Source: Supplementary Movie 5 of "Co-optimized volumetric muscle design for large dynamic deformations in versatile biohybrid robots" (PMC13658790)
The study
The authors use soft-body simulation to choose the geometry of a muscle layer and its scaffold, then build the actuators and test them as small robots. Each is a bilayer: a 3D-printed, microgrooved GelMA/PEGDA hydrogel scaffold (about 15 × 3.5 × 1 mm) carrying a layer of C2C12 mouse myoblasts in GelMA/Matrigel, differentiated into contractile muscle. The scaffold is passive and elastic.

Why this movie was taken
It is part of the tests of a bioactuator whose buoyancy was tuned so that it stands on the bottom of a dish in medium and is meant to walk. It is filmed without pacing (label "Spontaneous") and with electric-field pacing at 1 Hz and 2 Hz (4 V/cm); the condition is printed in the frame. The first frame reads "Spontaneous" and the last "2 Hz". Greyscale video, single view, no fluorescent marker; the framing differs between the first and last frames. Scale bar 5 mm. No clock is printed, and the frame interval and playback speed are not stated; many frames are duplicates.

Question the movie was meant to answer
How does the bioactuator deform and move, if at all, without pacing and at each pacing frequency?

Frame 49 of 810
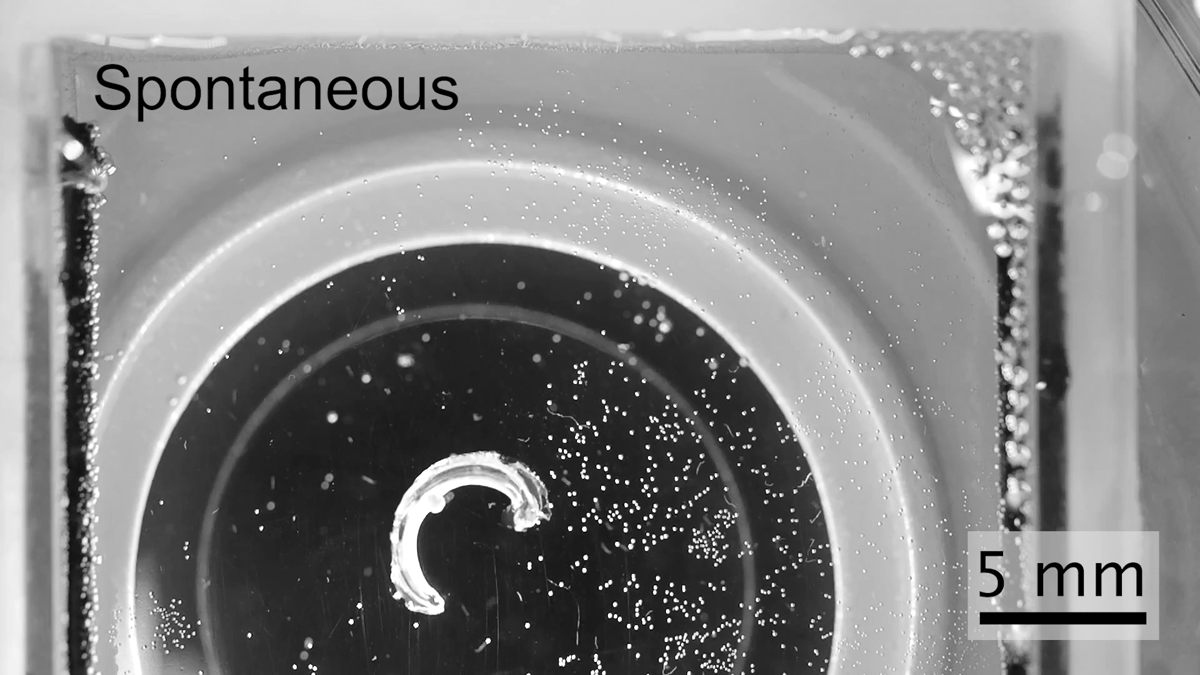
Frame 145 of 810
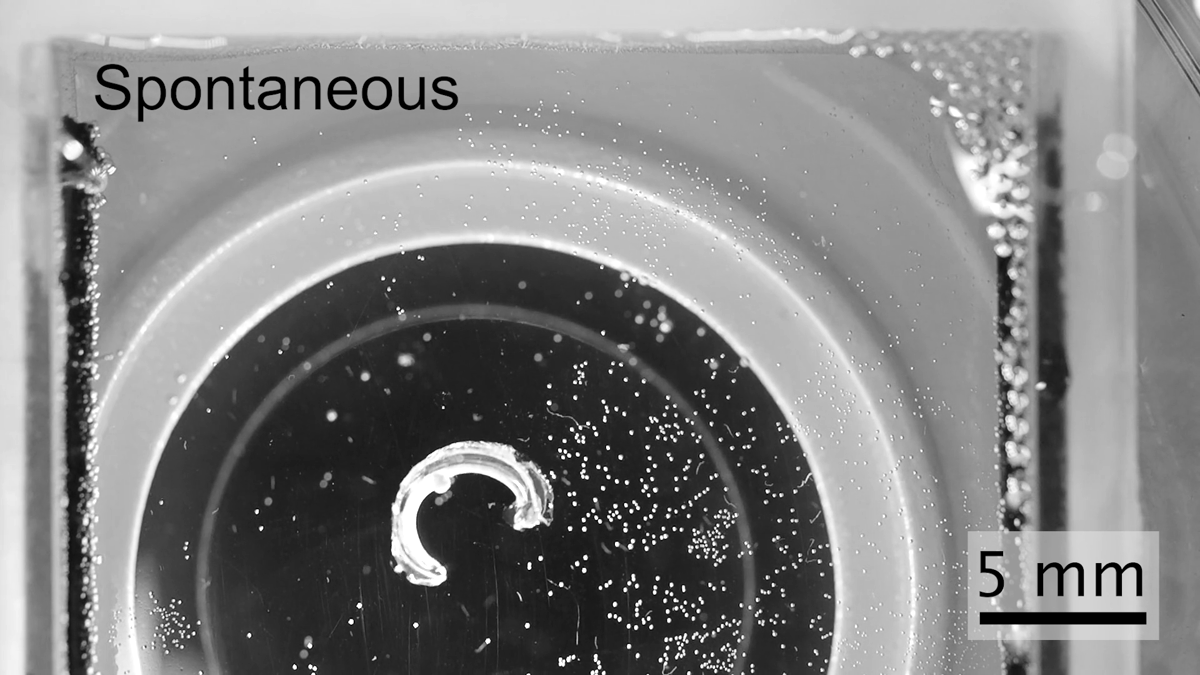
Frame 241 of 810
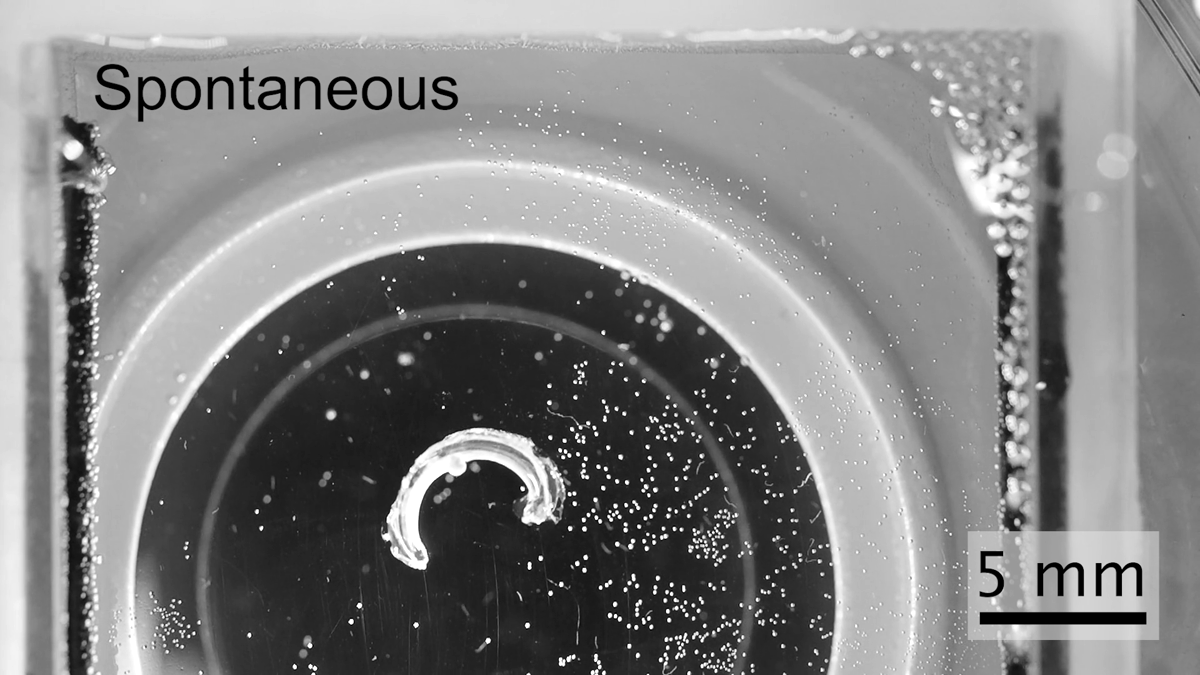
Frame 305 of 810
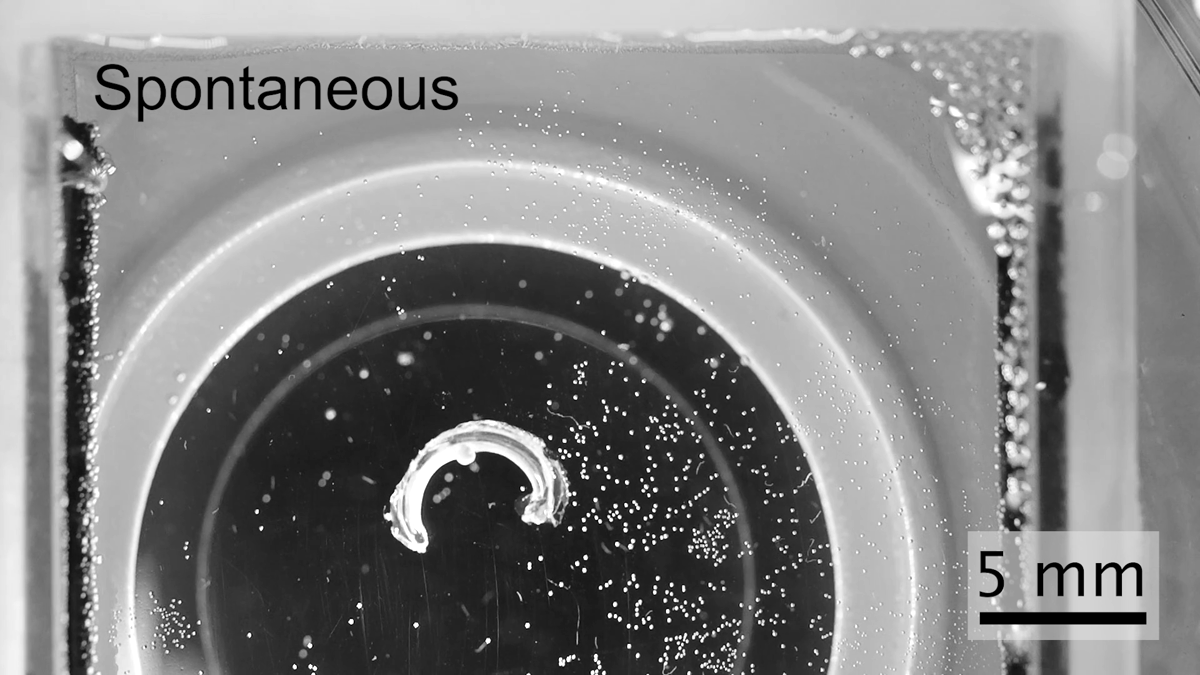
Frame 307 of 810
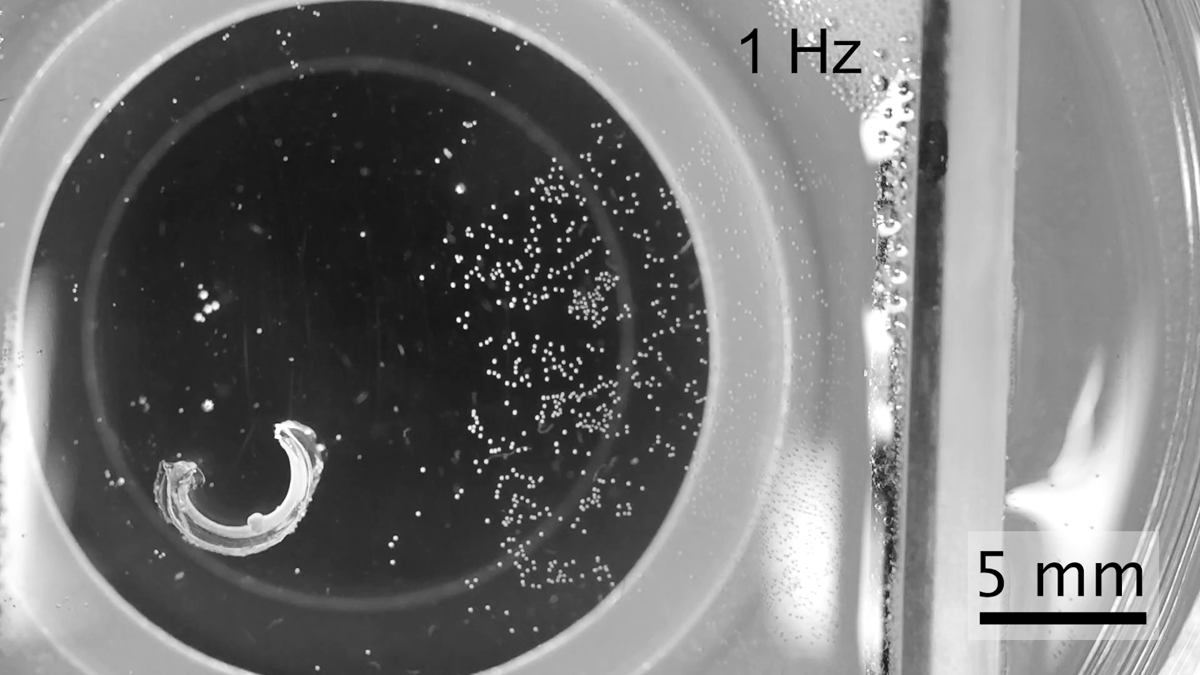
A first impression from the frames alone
Fast, metronomic whole-strip beating in skeletal myotubes with no pacing. Seen: about 36 full-depth twitches at a near-constant ~7.2-frame interval, with complete reopening and no partial beats. If 25 frames are one second, as in the companion 1 Hz movie, this is ~3.5 beats per second, faster than either paced condition. Known: mature skeletal fibres are electrically separate, while immature myotubes can express gap junctions and fire spontaneously. A constant deep stroke suggests a common pacemaker with electrical coupling, or mechanical coupling in which one region's shortening triggers the rest. The movie shows only bending, so the mechanism is inference.

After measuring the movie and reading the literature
Lab-grown muscle beats steadily with no pacing
One strip of lab-grown mouse skeletal muscle bends its whole length about 3.5 times a second with near clock-like timing under the "Spontaneous" label, which the source paper already reports and plots; what keeps its cells in step was not tested.

The mechanism is untested: there is no voltage or calcium imaging, coupling block, cutting or stimulus record. The observation is right, but it is the authors' own.

In the clip labelled "Spontaneous", one strip closes and fully reopens 36 times out of 36, with a period of 7.197 +/- 0.009 frames. The 2 Hz clip supplies a clock, giving 3.47 beats per second. Folding on that period yields a single waveform with no missed or partial beats; unequal sampled depths come from seeing every second frame. Scatter equals what that sampling would give, so jitter is bounded at 20-25 ms, not measured. Both arms close in the same sample, a resolution of 80 ms.

The paper says spontaneous twitching at about 3 Hz, with the same contraction as pacing, drives the most efficient walking. Fig. S15 plots the trace, the rate (about 3.5 Hz) and the stroke. Spontaneous contraction is also known in C2C12 sheets and in neuron-muscle strips.

The first reader proposed a shared pacemaker with electrical or mechanical coupling. That is partly supported, by one indirect result. In the 1 Hz clip, 29 beats repeat at intervals of about 0.35, 0.36 and 0.28 s, locked to each second. Tight grouping alone proves little, since a free-running 3.0 Hz rhythm passes that test in 99% of simulations. The unequal spacing does not arise so easily: none of 4,000 simulated free-running rhythms matched both features. The legend calls this regime "varied and not consistent". One rhythm reset by each pulse would explain it; so would a triplet evoked by each pulse. Rat myotube recordings, read as electrical coupling, give precedent for a shared rhythm.

Several measurements go against this reading. Under 2 Hz pacing all 21 beats are paced and none is extra, although a rhythm of 0.29-0.36 s should have slipped one in; it may have stopped or been suppressed. In Movie 11, the paper says the unpaced legs are not synchronised, but my measures do not establish that: correlation is -0.30 raw, +0.08 detrended and +0.34 for first differences, and 2 of 5 peaks coincide. That movie also shows irregular rather than metronomic unpaced beating. So 1 of 4 other movies shows unpaced beating, and none repeats the fast steady rhythm.

Leakage from the stimulator is unlikely: the period differs from 3.5 Hz by several standard errors and ignores whole seconds. It is not excluded.

A useful test would record the stimulus trigger and give single pulses at varied phases of the unpaced rhythm. A consistent phase shift would show reset; gap-junction block or cutting the strip would then separate electrical from mechanical coupling.

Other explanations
(1) Mechanical coupling, one region's shortening triggering others: about 17%. For: simultaneous closing fits. Against, weakly: two glued legs are said not to synchronise unpaced (text). My own measure does not establish this: raw r = -0.30, detrended r = +0.08, first differences r = +0.34, and 2 of 5 peaks coincide (frames 68, 96); leg movement also spills between regions. (2) A small active region bends the rest: about 13%. For: not excluded by bending. Against: both arms move, and stroke is about that of field pacing (2.1 vs 2.0 mm, Fig. S15A). (3) Hidden stimulation or leakage: about 7%. For: electrodes in the bath, no trace. Against: period 7.197 +/- 0.009 vs 7.130 for 3.5 Hz, and no phase relation to whole seconds (within-class scatter 11.6 frames at the 1 s period against 0.5 at its own); authors label it not paced. (4) Altered playback speed: about 3%. Against: Fig. S15C puts the beats on a 10 s axis; paced clips run at 25 frames/s. The unpaced clip has no clock of its own.

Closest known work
Nearest: PMC13658790 itself (opened): same clip, rate and trace; nothing of the observation is left as new, only the order inside its 1 Hz trace. PMC7064368 (opened in passages): neuron-muscle co-cultured strips, 48 of 88 contracting spontaneously before stimulation, some described as rhythmic; differs by having neurons, and no rate was found. PMC7411013 (opened): C2C12 myotubes on soft gelatin contract spontaneously from about day 10, qualitatively "more concerted"; no rate in passages read. PMC5095645 (opened): neuron-free rat myotubes fire concomitant bursts, read as electrical interconnection; sub-millimetre recording area. PMC10640616 (abstract only): calls C2C12 spontaneous activity negligible.

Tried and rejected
Hull and bounding-box measures drifted and merged with bubbles; replaced by a circle fit. Simple peak picking under-counted (29); thresholded events and folding gave 36. Template-fit interval scatter (CV 17%) reflects beats only 1-2 samples wide and is not used. The earlier three-cluster shuffle test is not used as proof: a free-running exact 3.0 Hz rhythm is as tight in 99% of simulations, so the evidence is the unequal spacing. My earlier "left leg every 17 frames, out of step" in Movie 11 is withdrawn: too few beats and a correlation that changes sign. Spectra of Movies 6-8 gave no beat rate. Searches on C2C12 entrainment and gap junctions found no match, which is not proof of absence.

